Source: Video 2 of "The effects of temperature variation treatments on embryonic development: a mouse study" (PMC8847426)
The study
The authors thaw one-cell hybrid mouse embryos (B6C3F1 x B6D2F1), culture them to the blastocyst stage under constant or 12 h/12 h alternating temperatures, and compare developmental timing, blastocyst morphology, gene expression and amino acids in the medium.

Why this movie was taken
It appears to be the "Video B" cited for development after compaction (inferred from file order and the printed times). Each panel shows one embryo, cultured singly in an EmbryoSlide microwell. Left: Well 3, labelled both T2 (38.5 °C day/37 °C night) and Control (constant 37 °C); which group this embryo came from is not stated. Right: Well 11, T1 (37 °C day/35.5 °C night). Grey transmitted-light images from an EmbryoScope incubator, no fluorescent marker; captured every 15 min. Each panel has its own clock in hours: 55.5 h left and 55.1 h right at the start, 95.9 h right at the end, when the left panel is blank. The clock's zero is not stated. No scale bar.

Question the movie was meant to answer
Does the temperature regime affect the timing and appearance of mouse embryo development after compaction?

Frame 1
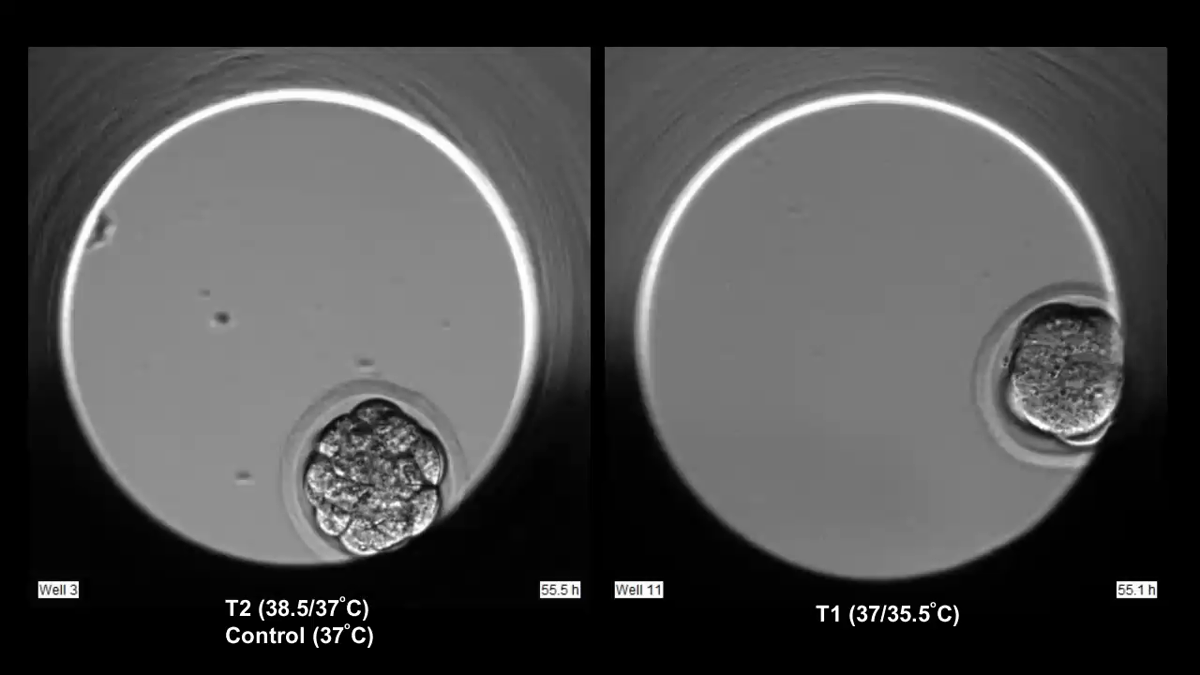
Each embryo is a preimplantation mouse embryo inside its zona pellucida, the glycoprotein shell seen as a pale ring around the cell mass. In mouse embryos generally, E-cadherin adhesion and actomyosin contractility flatten the blastomeres together at the eight-cell stage (compaction). The outer cells polarise and become trophectoderm, seal with tight junctions and pump ions inward, so that water follows and opens a blastocoel; enclosed cells form the inner cell mass. The blastocyst then expands, thins the zona and may hatch. Temperature could alter this schedule by changing the rates of metabolism, division and pumping, and the movie asks whether a cooler daily cycle (T1) does so.

Both embryos are now at the morula stage, with no cavity and a clear perivitelline space beneath a thick zona. The Well 3 embryo has many small, rounded blastomeres bulging from its surface, probably more than eight, so it has either compacted only loosely or its cells have rounded up around a recent division. The T1 embryo has a smooth outline and few visible cell borders, as expected of tight compaction, which also hides its cell number; the well edge obscures one side. Smoothness alone therefore does not show which is further along, and one embryo per panel cannot establish a treatment effect.

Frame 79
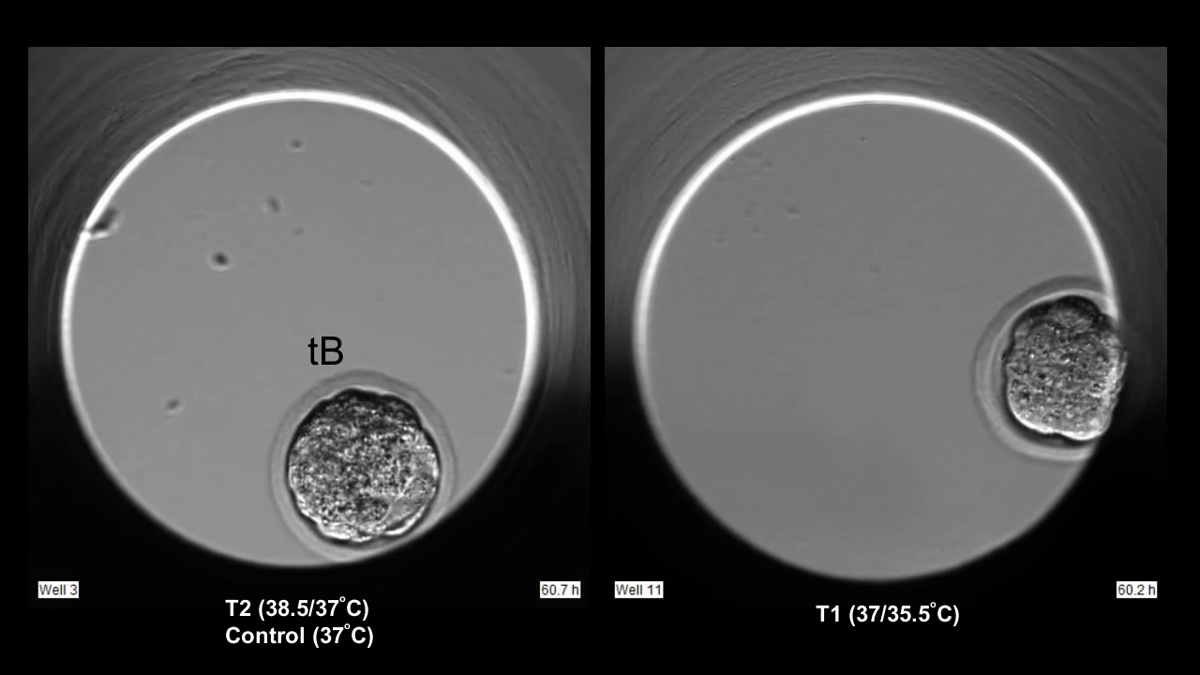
The Well 3 embryo has become a blastocyst, collapsed once, and is refilling. The authors mark tSB (start of blastulation) at 55.9 h, as a small, round fluid pocket appears at one side; by 57.0 h a second, larger pocket lies next to it across a surface cleft. Both swell, and from about 57.9 h they appear to merge into one cavity, after which the smooth embryo nearly fills its zona (marked tB, blastocyst, at 58.5 h). In other mouse embryos several pockets form at the base of the trophectoderm and coalesce in the same way (PMC6912163). Cavitation so soon suggests that the bulging cells at 55.5 h belonged to a late morula. Trophectoderm Na+/K+-ATPase and aquaporins, behind tight junctions, probably drive the filling. Between 59.2 and 59.4 h the embryo abruptly loses about 8% of its diameter (about a fifth of its volume) and its outer cells bulge, so fluid has escaped, probably through a junction weakened by cell division or wall tension. At 60.7 h it is rounder again, so the seal is probably recovering.

The T1 embryo shows no cavity. Its blastomeres round up from 56.7 h into a few large lobes, then flatten together by 59.2 h, most likely a division round followed by recompaction. Lobes larger than Well 3's cells suggest that it has fewer cells. It therefore trails Well 3, consistent with slower development in the cooler cycle, though embryo-to-embryo variation could also explain this.

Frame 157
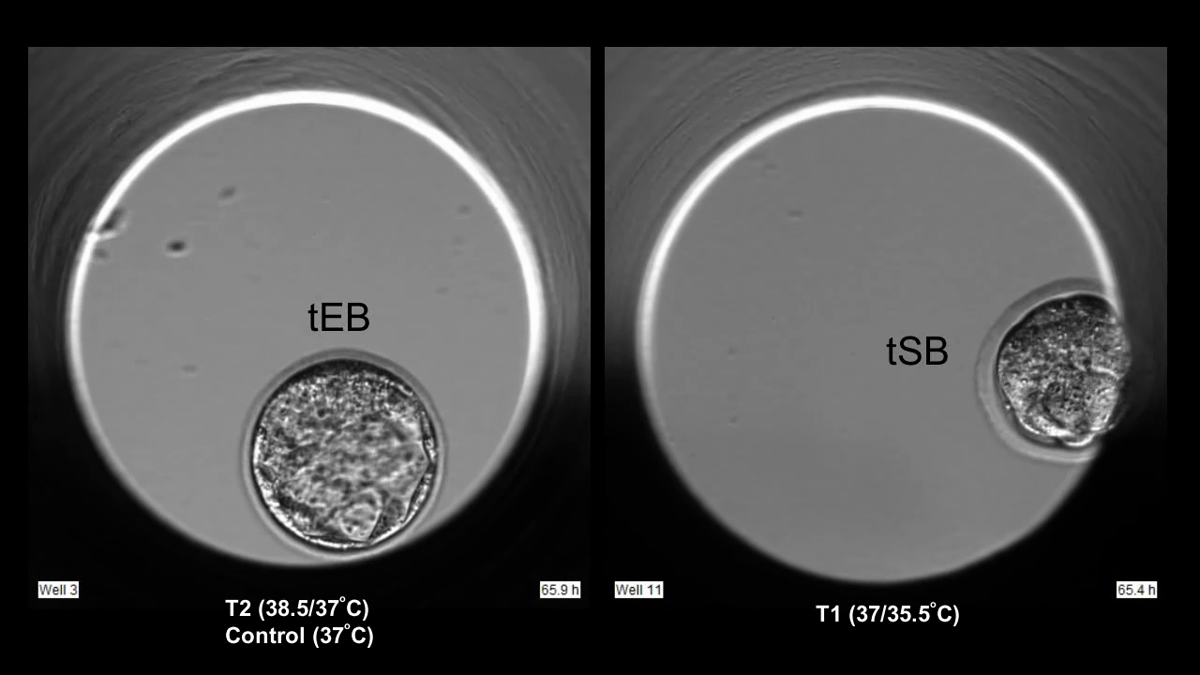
The Well 3 embryo has sealed its leak and become an expanded blastocyst (marked tEB at 64.9 h). It is smooth and round again by 61.6 h, then grows steadily with no collapse visible. Its diameter rises by nearly a quarter, implying roughly 1.9 times the volume if it stays near-spherical. Trophectoderm pumping is probably now outpacing leakage, and the pressure flattens its cells into a thin wall with angular outlines. The embryo has closed the perivitelline space and is stretching the zona, which becomes wider and thinner. The inner cell mass cannot be picked out in this focal plane.

The T1 embryo is only starting to cavitate. It is marked tSB at 62.9 h, and by 64.4-65.4 h a curved boundary outlines a small, off-centre cavity, while the zona remains thick. On the printed clocks, this start is about 7 h later than in Well 3. That fits slower division, junction sealing or ion transport in the cooler cycle, but this pair cannot separate temperature from individual variation.

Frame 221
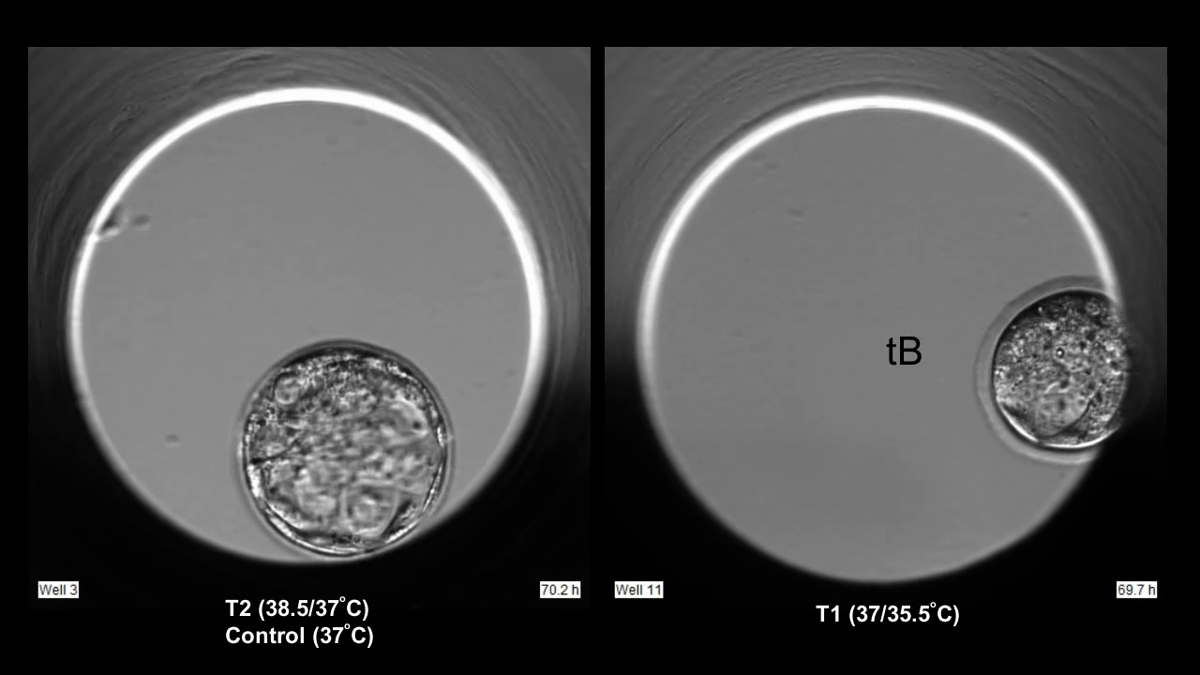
The T1 embryo loses its first small cavity, then rebuilds it and becomes a blastocyst. From 66.1 h its surface dents and rounded cells push out at one side; the curved cavity boundary fades after about 66.2 h, and the embryo is most lobed at 66.9-67.2 h. Its visible height and width hardly change, so this is a gradual loosening rather than a sudden deflation. A round of cell division with cortical contraction could do this, letting fluid escape through immature junctions. Recovery is slower: the cells flatten together over 67.6-68.9 h, and a smooth, round embryo is marked tB at 69.2 h; by 69.7 h it almost fills its still-thick zona, with a curved boundary outlining a larger cavity. The seal has probably recovered, so ion pumping can retain water again. The step from tSB to tB takes about 6 h, against 2-3 h in Well 3, and the lag has widened to about 11 h. The loss of the first cavity explains part of this, but this pair cannot show that cooling caused it.

The Well 3 blastocyst keeps expanding without collapsing. Its diameter rises by only about a twentieth, some 15% more volume if near-spherical, and it stretches the thin zona further, while trophectoderm outlines become clearer.

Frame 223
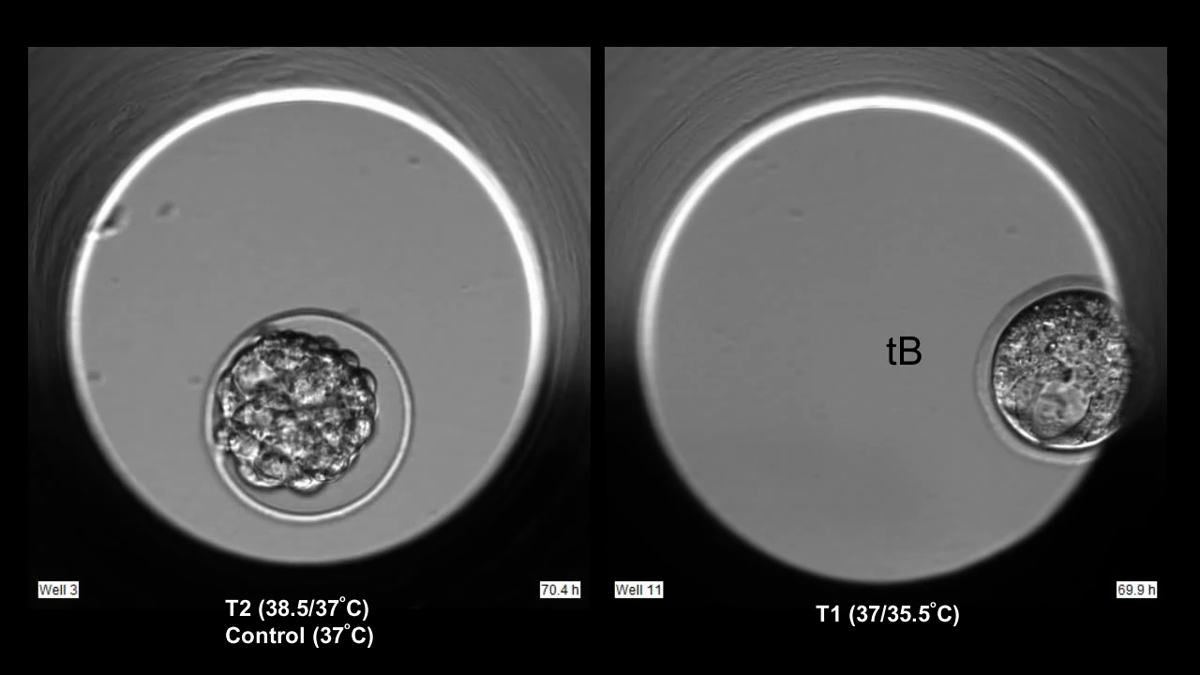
The Well 3 blastocyst abruptly loses its blastocoel pressure, its second collapse. Within one step of about 10 minutes on the printed clock the embryo's diameter falls by about a fifth, roughly half its volume if near-spherical, and it pulls away from most of the zona. Hours of filling undone this fast point to a leak through the trophectoderm rather than slowed ion pumping. In other mouse blastocysts, rising pressure stretches the wall until junctions fail, often beside a dividing cell; no division can be identified here. With tension released, the flattened trophectoderm cells recoil into rounded bulges, and no open cavity is discernible. The cells remain together, so this looks like deflation rather than disintegration.

The zona hardly recoils, its diameter falling only a few per cent, so much of its stretching was probably lasting. Escaped fluid probably fills the reopened perivitelline space.

The T1 blastocyst stays round and sealed at nearly constant size. A pale rounded area inside it is clearer, but could be cavity or a cell in focus.

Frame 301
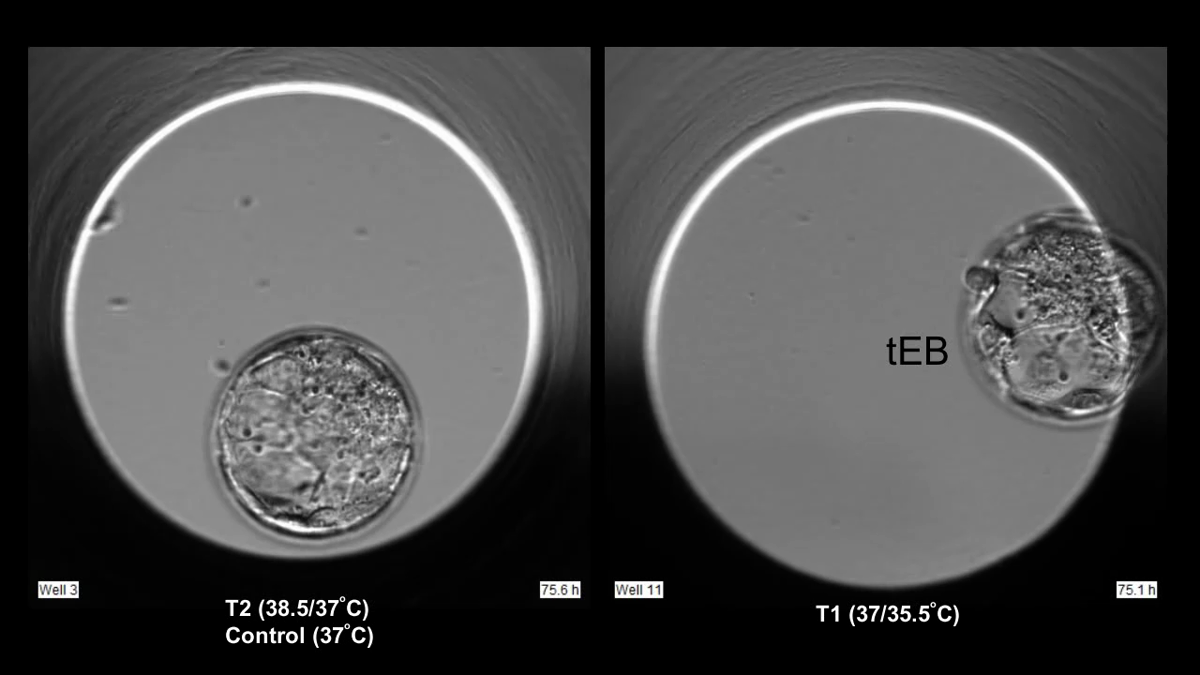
The Well 3 embryo reseals and refills, showing that its second collapse was reversible. By 71.2 h its bulging cells have begun to flatten together, and by 73.9 h it nearly fills the zona again, with about two-thirds of the lost diameter regained. At 74.1 h it slips back slightly and a gap reopens beneath part of the zona, so a small leak probably recurs; by about 74.9 h it is pressed outward again. What it lost in one 10-minute step thus takes about 5 h to recover largely. Such slow recovery fits junction repair followed by steady ion pumping and water entry. The zona barely widens because the embryo refills a shell already stretched. Trophectoderm cells flatten back into broad, angular outlines.

The T1 embryo becomes an expanded blastocyst (marked tEB at 73.1 h) without another complete collapse. Its pale area enlarges, supporting a cavity, and the embryo widens by about a fifth while thinning and stretching its zona. The lag shrinks to about 8 h, so collapses, not just temperature, affect these intervals. At 75.1 h its wall dents inward beside a small rounded body at the zona, possibly a dividing cell, a bleb or early hatching.

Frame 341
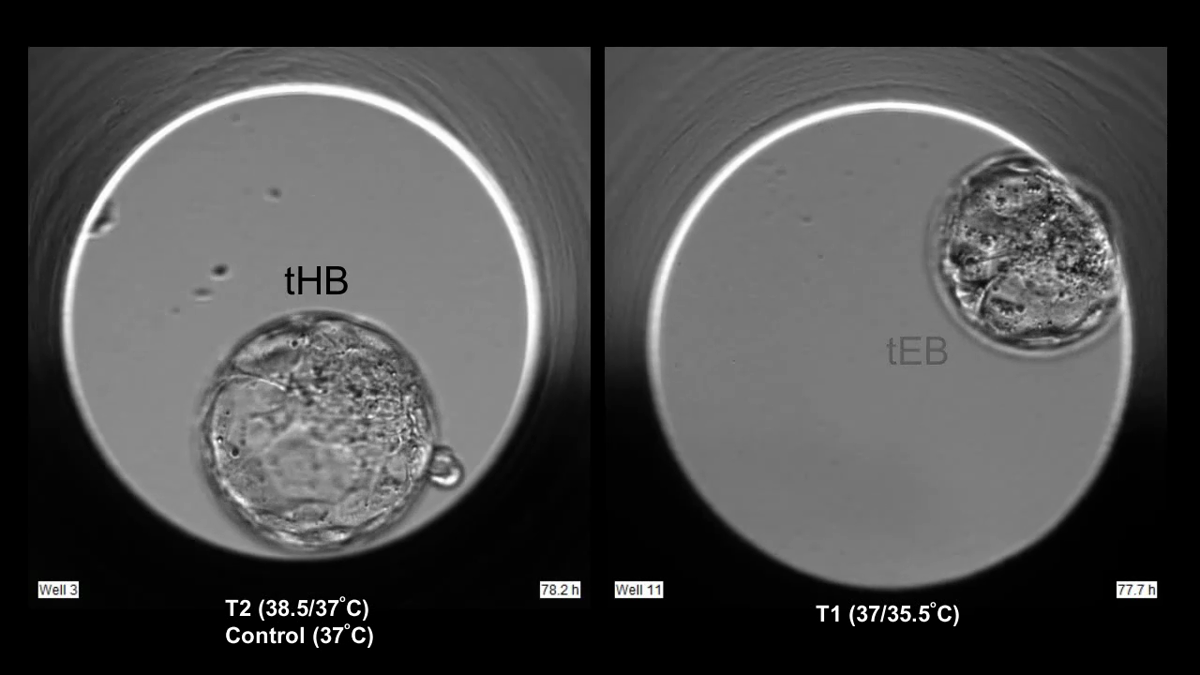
The Well 3 blastocyst begins hatching. A small bud appears outside its zona by 76.4 h and grows into a rounded projection, marked tHB (hatching blastocyst) at 78.1 h. Trophectoderm is probably being pushed through a small local breach. The embryo meanwhile widens by about a seventh (roughly half again in volume if near-spherical), so the bud is not an obvious leak, and the zona again thins and stretches. In mouse blastocysts, pressure and trophectoderm proteases both contribute to hatching; this movie directly supports only the first.

The T1 embryo loses its inward dent by 76.4 h, then collapses within one 10-minute step, at 76.6 h: it pulls away from the zona, reopening a wide perivitelline gap, and its trophectoderm bulges around a smaller but still open cavity. It re-expands by 77.7 h to nearly fill its zona, so this leak probably reseals faster than Well 3's did at 70.4 h. The small body at its zona is still there in the step before the collapse and cannot be found after it. A hatching bud drawn back by the deflation would vanish like this, but no gap in the zona is visible, so a bleb or loose cell remains possible.

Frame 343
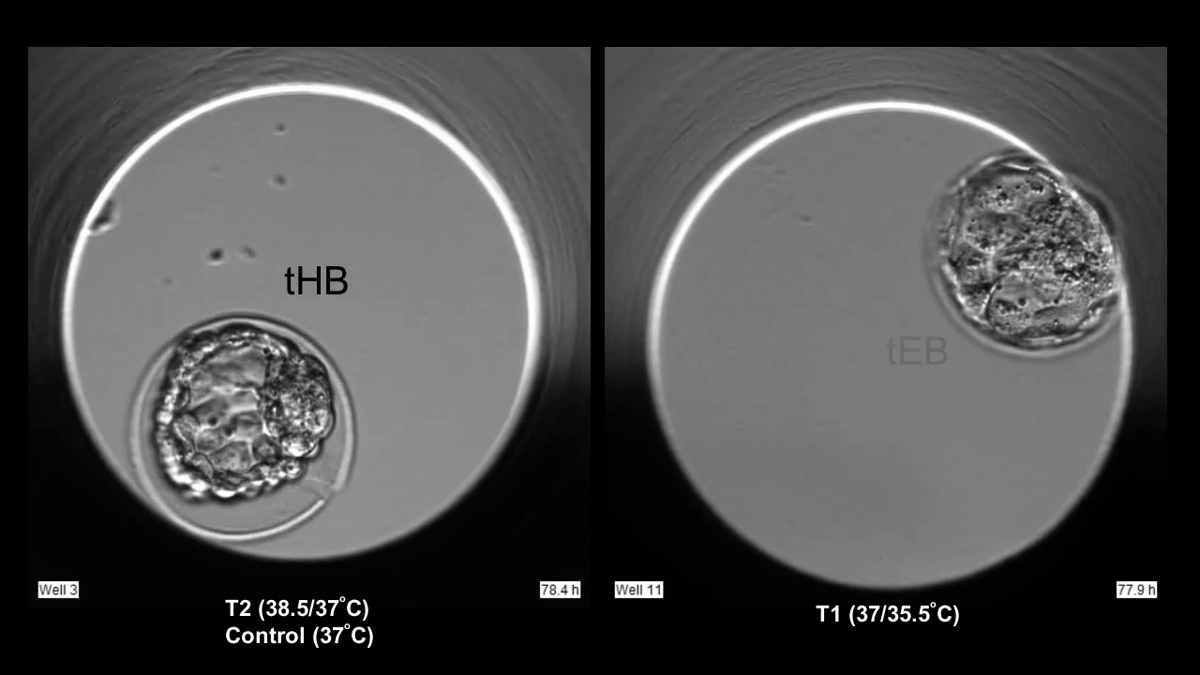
The Well 3 blastocyst collapses for a third time and withdraws its hatching bud. Within one step of about 10 minutes its diameter falls by about a fifth, roughly half its volume if near-spherical, and its stretched trophectoderm recoils into a thick, beaded rim. Such speed again points to fluid escaping through the wall. The bud's cells may have torn or loosened junctions, so the earlier view that the bud was not a leak is less secure, but the leak site cannot be seen.

The zona keeps nearly its full diameter and now shows a clear gap where the bud was, confirming a local breach. Faint strands still link the embryo to this opening, probably drawn-out trophectoderm membrane or retraction fibres. Deflation also reveals a compact, granular cluster on the side nearer the gap, probably the inner cell mass, beside paler, polygonal trophectoderm cells. Hatching has thus paused with its exit already open.

The T1 embryo remains almost refilled, with little change.

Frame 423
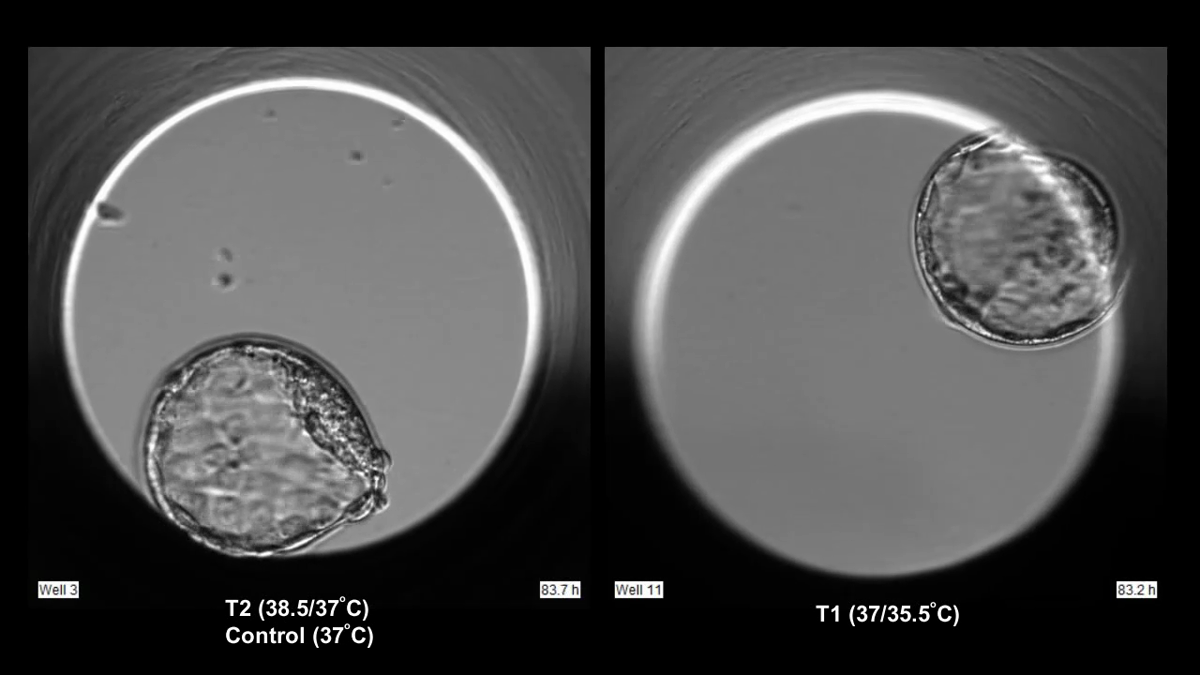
The Well 3 blastocyst reseals, refills and pushes back out through the hole in its zona. Its cells flatten together by 79.4 h, it fills the shell by about 80.6 h, and at 81.1 h it is pressed tightly against the stretched zona. By 82.1 h a broad cone of embryo bulges through the opening, ending in a cluster of small, rounded cells. Between 82.4 and 82.6 h the embryo collapses again in one step and draws nearly all of this back, leaving a free zona edge, before pushing out again by 83.7 h. The hole probably acts as a weak point through which pressure drives trophectoderm, with leaks causing brief reversals. The granular cluster has flattened into a crescent against the wall near the exit, facing the large blastocoel, which supports its identity as inner cell mass.

The T1 embryo deflates slightly at 78.9 h, its cells bulging under the zona, then refills within about an hour and expands by about a tenth, thinning its zona. At 82.7-82.9 h a small projection reaches outside the zona, then shrinks to a low film by 83.2 h. T1 has therefore probably breached its zona, about 6 h after Well 3's first bud. A change of focal plane at 82.6 h sharpened the zona, so an earlier bud could have been missed.

